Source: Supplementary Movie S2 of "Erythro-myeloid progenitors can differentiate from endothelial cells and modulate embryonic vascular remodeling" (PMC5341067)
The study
The authors use lineage labelling, embryo culture and live imaging of mouse embryos to ask where EMPs, early yolk sac blood progenitors, come from, and how they and their progeny relate to the endothelium, blood flow and vascular remodelling.

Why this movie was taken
It is part of the description of how labelled early myeloid cells behave in the yolk sac vasculature of living embryos with blood flow. Csf1r-MeriCreMer; Rosa26-tdTomato embryos were pulsed with tamoxifen in utero at E7.75, so Csf1r-expressing cells and their descendants are red (tdTomato). Embryos were harvested at E9.0 and injected with Alexa Fluor 488 acetylated low-density lipoprotein (AcLDL), which labels endothelial cells (green). Single panel, confocal laser scanning, one image every 6 min; no clock is visible in the frames supplied. A very fast-moving cell can appear as a streak within a single frame. The white arrowhead marks a red cell of interest. Scale bar 25 µm.

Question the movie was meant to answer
Where are the red cells relative to the green vessel walls, and do they change position, and in what way, over time?

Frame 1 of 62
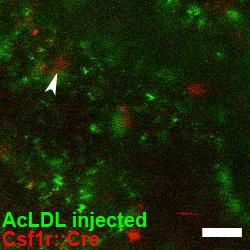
The yolk sac at E9.0 is a blood-filled vascular plexus that is being remodelled by flow while it also produces blood. Endothelial cells line its channels and take up injected AcLDL through scavenger receptors, so the label gathers in endocytic vesicles. That explains why the walls appear here as scattered puncta and patches, with one longer strip that is probably a stretch of vessel wall, rather than as continuous outlines. Macrophages can also take up AcLDL, so the label alone does not prove endothelial identity.

Tamoxifen at E7.75 permanently switched on tdTomato in cells then expressing Csf1r. The label therefore reports ancestry, including EMPs and their progeny, and not current Csf1r expression. The movie asks whether these cells stay at the wall, crawl, or travel with the blood.

At the start, labelled cells are sparse and mostly compact. The arrowed cell, roughly 10 µm across, lies among AcLDL-positive puncta, consistent with contact with endothelium, though one optical plane cannot show whether it is inside, within or outside the wall. Another rounded cell sits in an AcLDL-poor space, possibly a lumen. A thin tdTomato streak near the lower strip probably records a cell swept past during scanning, suggesting that blood is flowing. Migration cannot be judged yet.

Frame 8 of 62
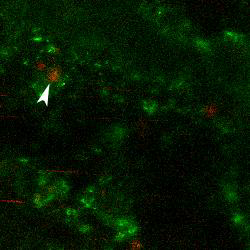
Labelled cells now show two behaviours: some stay at the tissue while others travel in blood. Over about 42 minutes the arrowed cell remains in its cluster of AcLDL-positive endothelium, which partly cups it, so it is probably adherent or embedded. It shifts by roughly 8 µm, but nearby AcLDL patches and the wall strip move similarly, so most of this is tissue drift. It does change position slightly relative to its smaller tdTomato neighbour, which could reflect local crawling or a tilt of the tissue through the optical plane.

Thin tdTomato streaks recur and now cross the AcLDL-poor band at left, supporting a perfused lumen there. A round labelled cell appeared among the lower-left endothelium in frame 3 and was gone by frame 5. Its intact outline means it was slow or briefly arrested during the scan, as in transient adhesion, although focus change is possible.

The right-hand cell has also persisted, so it is not floating freely as its AcLDL-poor surroundings might have suggested.

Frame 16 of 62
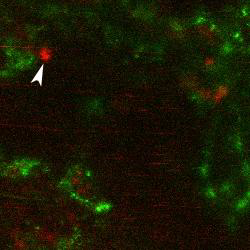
The arrowed cell now changes position relative to the endothelium, probably by crawling along or out of the wall toward the lumen. It started overlapping the top of an AcLDL-positive patch, rounded that patch's edge, and now sits beside it at the border of the AcLDL-poor space. The tissue drifts meanwhile, but the cell gains about 6-8 µm on the patch, most of it within about 20 minutes near the middle of this interval. That is roughly 0.3 µm/min, far slower than blood and also well below the 9-36 µm/min of patrolling monocytes in adult vessels (PMC5742122).

As it leaves, the cell first looks drawn out and suddenly brighter in tdTomato, then becomes compact, while a small labelled body appears for a few frames between it and the patch. This could be a trailing piece of the cell, or a neighbour that came into focus.

Many thin tdTomato streaks now cross the AcLDL-poor space, strengthening the case that it is a perfused lumen. The cell nevertheless stays, so it is probably still tethered. Its brightening and later loss of AcLDL overlap fit emergence from the wall, but could also mean it came into focus. Focus is clearly changing: endothelial puncta thin out across the field, and labelled cells newly visible beside the right-hand endothelium need not have arrived there.

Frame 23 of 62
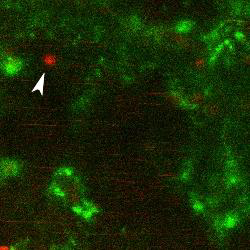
The arrowed cell first holds still, then moves off and separates from its AcLDL-positive patch. For about 24 minutes it keeps its spacing from the patch, the ring-like endothelium below and the faint patch in between. Over the next 18 minutes it gains roughly 9-10 µm on all three, about 0.5 µm/min. Such close agreement means uniform tissue drift cannot explain it, though layers shearing at different depths still could. The cell cannot be floating freely while other tdTomato cells cross the field as streaks. It has left the contact I took as its tether, so it probably grips endothelium or matrix above or below the plane, where AcLDL is weak. Its compact shape shows no clear lamellipodium.

A dimmer labelled cell overlaps the patch midway and then fades, so labelled cells there differ in attachment or depth. The ring still encloses faint tdTomato, possibly cells within a tissue island between channels or in a small vessel. A thick, short streak ends at the ring's edge in frame 19, probably a blood cell slowing there. AcLDL brightens everywhere at the last time point, suggesting a detection change, not sudden uptake.

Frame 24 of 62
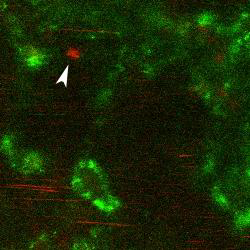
The arrowed cell is holding its place in the wall tissue over these 6 minutes, not crawling measurably. The whole plexus slides by roughly 15 µm, and the cell goes with it: its gap from the AcLDL-positive patch is essentially unchanged, and the ring, faint patch and labelled cells at right shift by nearly the same amount. Being carried along with the tissue supports a continuing attachment, probably to endothelium or matrix outside this plane. It also means any crawling is slow or intermittent. The cell looks slightly dimmer and flatter, but one frame cannot separate a shape change from focus or motion during the scan.

Blood continues to flow around it. Long, slightly slanted tdTomato streaks, probably labelled cells crossing several scan lines, now run beside and below the ring, and another passes above the arrowed cell. The ring's more complete AcLDL outline, flanked by streaks with none clearly crossing it, favours an endothelium-covered tissue island over a small vessel. At about 25 µm long it is much broader than the thin pillars, up to 4 µm across, described in zebrafish vessels (PMC10706262).

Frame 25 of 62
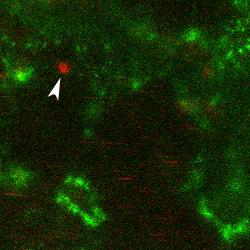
The arrowed cell stays attached while the plexus slides back the other way, by roughly 12 µm. It travels with the AcLDL-positive endothelium and the labelled cell at right. It gains only 1-2 µm on its old patch, the ring and the faint patch, too little in one step to call crawling. The cell is round and bright again, so the flattening I noted last time was probably focus or motion during the scan, not spreading on the wall. It shows no visible protrusion, which suggests a rounded adherent cell.

The ring's lower-left wall now forms a nearly continuous AcLDL line, and the wall at lower right also joins up. Endothelium is unlikely to rebuild that much in 6 minutes, so a slightly different optical section is likelier. A faint tdTomato spot beside the old patch could likewise have come into focus or arrived. Streaks are shorter and fainter but still cross the AcLDL-poor space, so labelled cells are still being carried by flow; streak length alone cannot show whether it slowed.

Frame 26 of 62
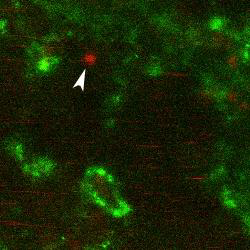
The arrowed cell remains attached while the plexus swings back by about 16 µm, reversing the previous slide. It keeps nearly the same pace as the ring, the old AcLDL-positive patch and the faint patch. Each single step is too small to call, but over the last 18 minutes the cell has gained about 3-5 µm on all three landmarks in the same direction. That suggests a slow advance of roughly 0.2 µm/min by a compact cell with no visible protrusion, hidden beneath a much larger tissue motion; shear between depths remains possible.

Blood still flows through the AcLDL-poor space: short tdTomato streaks recur at new positions, one ending against an endothelial patch to the right of the arrowed cell. The ring is now almost closed, and its faint tdTomato interior persists as a haze rather than streaks. This further favours a tissue island holding stationary labelled cells, though autofluorescence or a vessel with stagnant contents remain possible. Labelled cells by the right endothelium look sharper but keep their place there, probably a focus change.

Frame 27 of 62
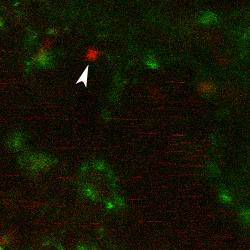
The arrowed cell probably makes a small move of its own. The nearby AcLDL-positive patches and the ring all drift the opposite way sideways, while the cell shifts away from its old patch by about a third of its diameter, roughly 3-4 µm in 6 minutes. Crawling could cover that, but shear between depths remains possible because the landmarks do not move equally. The cell looks slightly angular, which may hint at shape change, yet it has no clear protrusion.

AcLDL dims across the plexus and the ring breaks up again, which points to a change in focus or detection, not endothelial loss. The ring's tdTomato haze fades too, so it is weaker evidence for stationary cells inside. A labelled cell beside the old patch and another by the right endothelium become clearer where faint signal already was, so both probably came into focus. The second overlaps AcLDL, through uptake or overlying endothelium. Many short streaks show that labelled cells are still being carried by blood.

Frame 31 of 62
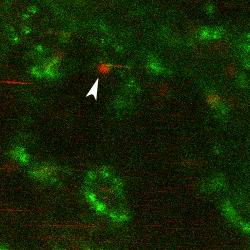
The arrowed cell makes a slow net move along the tissue, but a small one. Over 24 minutes the plexus drifts and the cell gains only about 3-4 µm sideways on the old AcLDL-positive patch, the faint patch and the ring, near 0.15 µm/min. Much of that comes in a single step, and the last two steps add almost nothing against the ring. The shared direction still fits slow crawling over endothelium or matrix, but a shift this size adds little to last note's suggestion, and shear between depths is not excluded.

In frame 29, short, ragged tdTomato fragments lie along the lower-right endothelium, gone six minutes later. They are probably labelled cells slowing or rolling along the wall; a single cell advancing in heartbeat-driven steps could also leave several fragments.

The thin line now touching the arrowed cell matches the slanted streak near its old patch, so it is probably a passing blood cell, not a protrusion. Faint tdTomato persists inside the ring, again favouring resident labelled cells or autofluorescence there. The general AcLDL brightening suggests changed focus or detection.

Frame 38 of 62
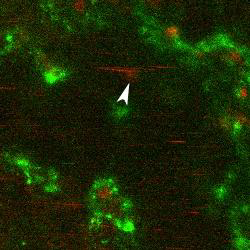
The arrowed cell continues to move over the tissue, unevenly and a little faster than before. Over about 42 minutes it gains roughly 15 µm on both the old AcLDL-positive patch and the ring, mostly in the later frames, and passes the faint patch that had been ahead of it. Crawling on endothelium or matrix outside this plane could cover that, but the optical plane is shifting too, so shear between depths may contribute.

From frame 36 the cell dims and blurs, now appearing triangular with long tdTomato streaks across its top edge. It is probably leaving focus as blood cells pass. Flow tugging a loosening cell is possible, but release is not shown.

The new plane reveals a nearly continuous upper-right wall with labelled cells along it, and a distinct rounded tdTomato cell inside the ring, making autofluorescence less likely. A thick, short streak by the old patch in frame 36, gone six minutes later, suggests a cell slowing briefly near the wall.

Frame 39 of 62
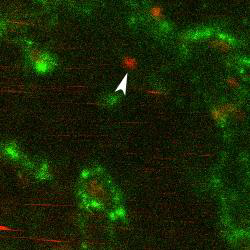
The arrowed cell is still attached and shows its clearest movement of its own so far. The old AcLDL-positive patch, the faint patch below and the ring all shift together by about 10 µm, but the cell does not follow their sideways motion. It therefore gains roughly 6 µm on them in 6 minutes, near 1 µm/min. Crawling could produce that burst, although the cell was blurred last time and shear between depths remains possible; the upper wall and its labelled cell move by a different amount from the ring.

The cell is round and bright again, and the long streaks across its top are gone. This weakens the idea that flow was pulling it loose: its triangular look was probably defocus plus passing blood cells.

Blood still carries labelled cells, now including bright, tapered streaks at lower left. The ring looks like a more complete endothelial outline, and its labelled interior persists but is hazier, probably a resident cell slipping out of focus.

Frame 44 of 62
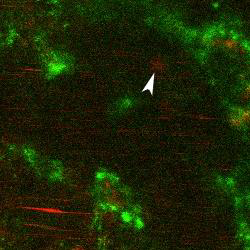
The arrowed cell moves back and forth before making net progress, so it is probably still tethered. It first falls back roughly 10 µm relative to its old AcLDL-positive patch and the faint patch below, recovers most of that six minutes later, then gains more over the following steps. Its net gain is about 8-9 µm in 30 minutes, again around 0.3 µm/min, which fits slow crawling.

The reversal means the burst I called its clearest movement at frame 39 is weak evidence for crawling. A labelled cell at the upper wall, if it is the same cell throughout, jumps and returns at the same time points but in the opposite sideways direction relative to the ring. That points to the tissue tilting or the optical section changing depth, though flow-driven swaying of a tethered cell remains possible.

The arrowed cell ends dim and diffuse, probably leaving focus; release into flow is not shown. Labelled blood cells still streak past, while labelled cells under the upper-right endothelium and tdTomato signal inside the ring persist, consistent with resident cells.

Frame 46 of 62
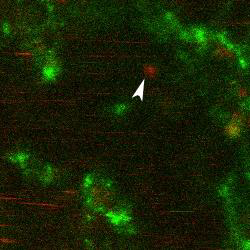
The arrowed cell is still attached and makes no measurable movement of its own over these 12 minutes. The plexus slides sideways, then reverses its lengthwise drift. The cell follows both steps, keeping nearly the same spacing from the old AcLDL-positive patch and the faint patch below. Crawling therefore appears to have paused, or is too slow to separate from tissue motion.

The cell is again compact and brighter in tdTomato, so its dimming at frame 44 was probably a brief loss of focus, not the start of release. It still shows no clear protrusion.

Labelled cells continue to pass in blood as streaks on the far side of the ring, while the ring keeps a diffuse tdTomato interior, consistent with resident cells in a tissue island. Under the sharper upper-right endothelium, a labelled cell stays in place. Another at the right wall overlaps AcLDL more fully, which could reflect uptake by a macrophage or endothelium at the same spot in projection.

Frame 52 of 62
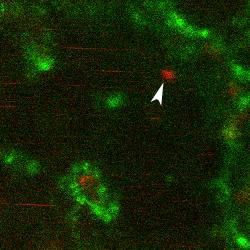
The arrowed cell resumes moving over the tissue after its pause. For about 12 minutes it keeps its spacing from the old AcLDL-positive patch, then gains roughly 15 µm on it over the next 24 minutes, near 0.65 µm/min. The ring, the faint patch and the upper and right walls give a similar gain, so this is not drift of one landmark. The largest part, about 9-10 µm, comes in one step when the surrounding endothelium slides sideways and the cell does not follow. Unlike the burst around frame 39, this gain is not reversed. The cell leaves the patches behind it and closes on the right-hand wall, so crawling is now the better explanation, though it could also be riding on a layer at another depth. It stays rounded with no clear protrusion. Its tdTomato nearly doubles in the same step as the largest gain, so a focus change accompanied it.

Labelled blood cells still streak through the AcLDL-poor space, so the arrowed cell is resisting flow. The ring becomes a nearly closed endothelial outline around a distinct labelled cell, which strengthens the case for a resident cell within a tissue island.

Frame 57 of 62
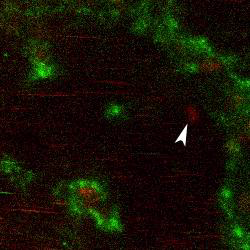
The arrowed cell travels over the tissue in its longest one-way movement so far and changes course. It gains about 22-27 µm in 30 minutes on the patches, the ring and both walls, or 0.7-0.9 µm/min, with a slower phase midway. Until now it moved almost straight away from its old patch; now it bends to run obliquely beneath the upper wall and alongside the approaching right wall, as if following the curve of the vessel. The upper wall's labelled cell moves mainly with the endothelium, so the arrowed cell is passing it. Such consistent travel strengthens crawling over unseen endothelium or matrix and makes shear between depths less likely. Ordinary rolling is unlikely, since yolk sac macrophage precursors roll at about 25 µm/s at E10.5 (PMC5758709), but slow creep under flow remains possible.

The cell becomes slightly elongated, without a clear protrusion. It ends dim while the labelled cell in the ring stays bright, so it is probably leaving focus. It has not visibly joined the wall or the circulation, where labelled cells still streak past. A brief AcLDL-positive streak at far left may be a circulating cell that took up the label.

The cell inside the ring changes outline but stays confined, consistent with a resident cell shifting shape or depth.

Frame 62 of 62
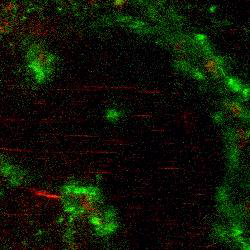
The arrowed cell stops advancing and partly falls back, so the steady one-way travel I described last time did not last. It gains about 3 µm on the faint AcLDL-positive patch at first and holds for six minutes. It then retreats roughly 5-6 µm relative to the patch, and also loses ground against the ring and the right wall, ending only about 2-3 µm behind its position at the start of this interval. A crawling cell turning back, or a tethered cell swaying under flow, could do this, and shear between depths is possible again.

The cell dims over the last three time points and ends as a faint, elongated smear short of the right wall, probably leaving focus; neither entry into the wall nor release into blood is shown.

The ring's labelled cell stays enclosed throughout, consistent with residence in a tissue island. Thick tdTomato streaks end at the ring's edge twice, 18 minutes apart, suggesting separate blood cells slowing or deflecting there. A bright AcLDL streak is probably a circulating cell or particle carrying label. Labelled cells thus remain divided between slow, wall-associated residents and passengers in flow.

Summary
The yolk sac plexus carries blood between endothelial walls while labelled Csf1r-lineage cells either stay near those walls or pass in the flow. At first (0-90 min) the arrowed cell lies among AcLDL-positive endothelium, then shifts to the patch's edge and brightens, as if emerging from the wall or coming into focus. It holds there until about 115 min, separates by about 130 min, and moves across the AcLDL-poor lumen, seen in projection, while the whole plexus swings back and forth. Its centre is roughly 27 µm from the middle of its starting patch at 138 min, 38 µm at 180 min and 67 µm at 258 min. Advance is uneven: it reverses briefly near 234 min, nearly pauses from 258 to 288 min, gains about 40 µm on the ring and faint patch by 342 min while bending along the right wall, then falls back 5-6 µm. By 366 min a faint smear, probably this cell, lies short of the right wall, near 100 µm from the patch. Net speed is about 0.25 µm/min, reaching about 0.75 µm/min late. That fits slow crawling over endothelium or matrix outside the plane, well below the 9-36 µm/min of adult patrolling monocytes (PMC5742122). Circulating labelled cells cross as streaks throughout, and others remain in the ring and right wall. Neither wall entry nor release is shown.

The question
The movie answers partly. Labelled cells occupy three places: beside or within AcLDL-positive walls (frames 1, 44, 62), inside the endothelial ring (44, 62), and in the lumen as streaks (24, 31, 44, 62). They do change position. The arrowed cell leaves its endothelial patch slowly and intermittently (frames 11-14, 20-23, 36-39, 42-44, 49-58), while streaking cells pass within one scan. Movement beyond tissue drift is clear over hours and agrees across several landmarks, but not in most single steps; the jump at frames 39-41 is doubtful because an upper-wall cell jumps the opposite way. Whether leaving the patch at frames 11-16 was true entry into the vessel cannot be settled, because focus changed too. A single optical plane cannot show whether the cell crawls inside the vessel, over it or in the wall, nor exclude flow-driven creep or shear between depths. Ordinary rolling is unlikely: rolling yolk sac precursors move at about 25 µm/s at E10.5 (PMC5758709).

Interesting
First, the arrowed cell may travel downstream. Measurable streaks nearly all slant the same way (frames 24, 31, 44, 62), so flow kept one direction; if scanning ran top to bottom, blood flows the way the cell moves. Thick streaks end at the same side of the ring (19, 59, 62), which would then be its upstream face. Flow could push or orient the cell. Confidence is low to moderate. Fast line scans would give flow direction, and stopping flow or blocking integrins would separate creep from crawling.

Second, a labelled cell stays within the endothelial ring, perhaps a macrophage in a tissue island between channels. The ring, about 25 µm long, is much broader than the thin intravascular pillars described elsewhere (up to 4 µm, PMC10706262). Such islands are eliminated as channels merge in the chick chorioallantoic membrane (PMC8669669), but this one shows no clear shrinkage in 6 hours. Confinement is fairly sure; identity is not. Z-stacks with PECAM1 and F4/80, then local ablation, would test whether the cell matters for vessel merging.

Third, the cell's fastest, most directed travel (frames 49-58) comes as it nears the right wall and bends to follow it. It may sense the wall, or be steered by flow that curves there. Confidence is low because focus changes too. Volumetric imaging with an endothelial membrane reporter and flow tracers would decide.

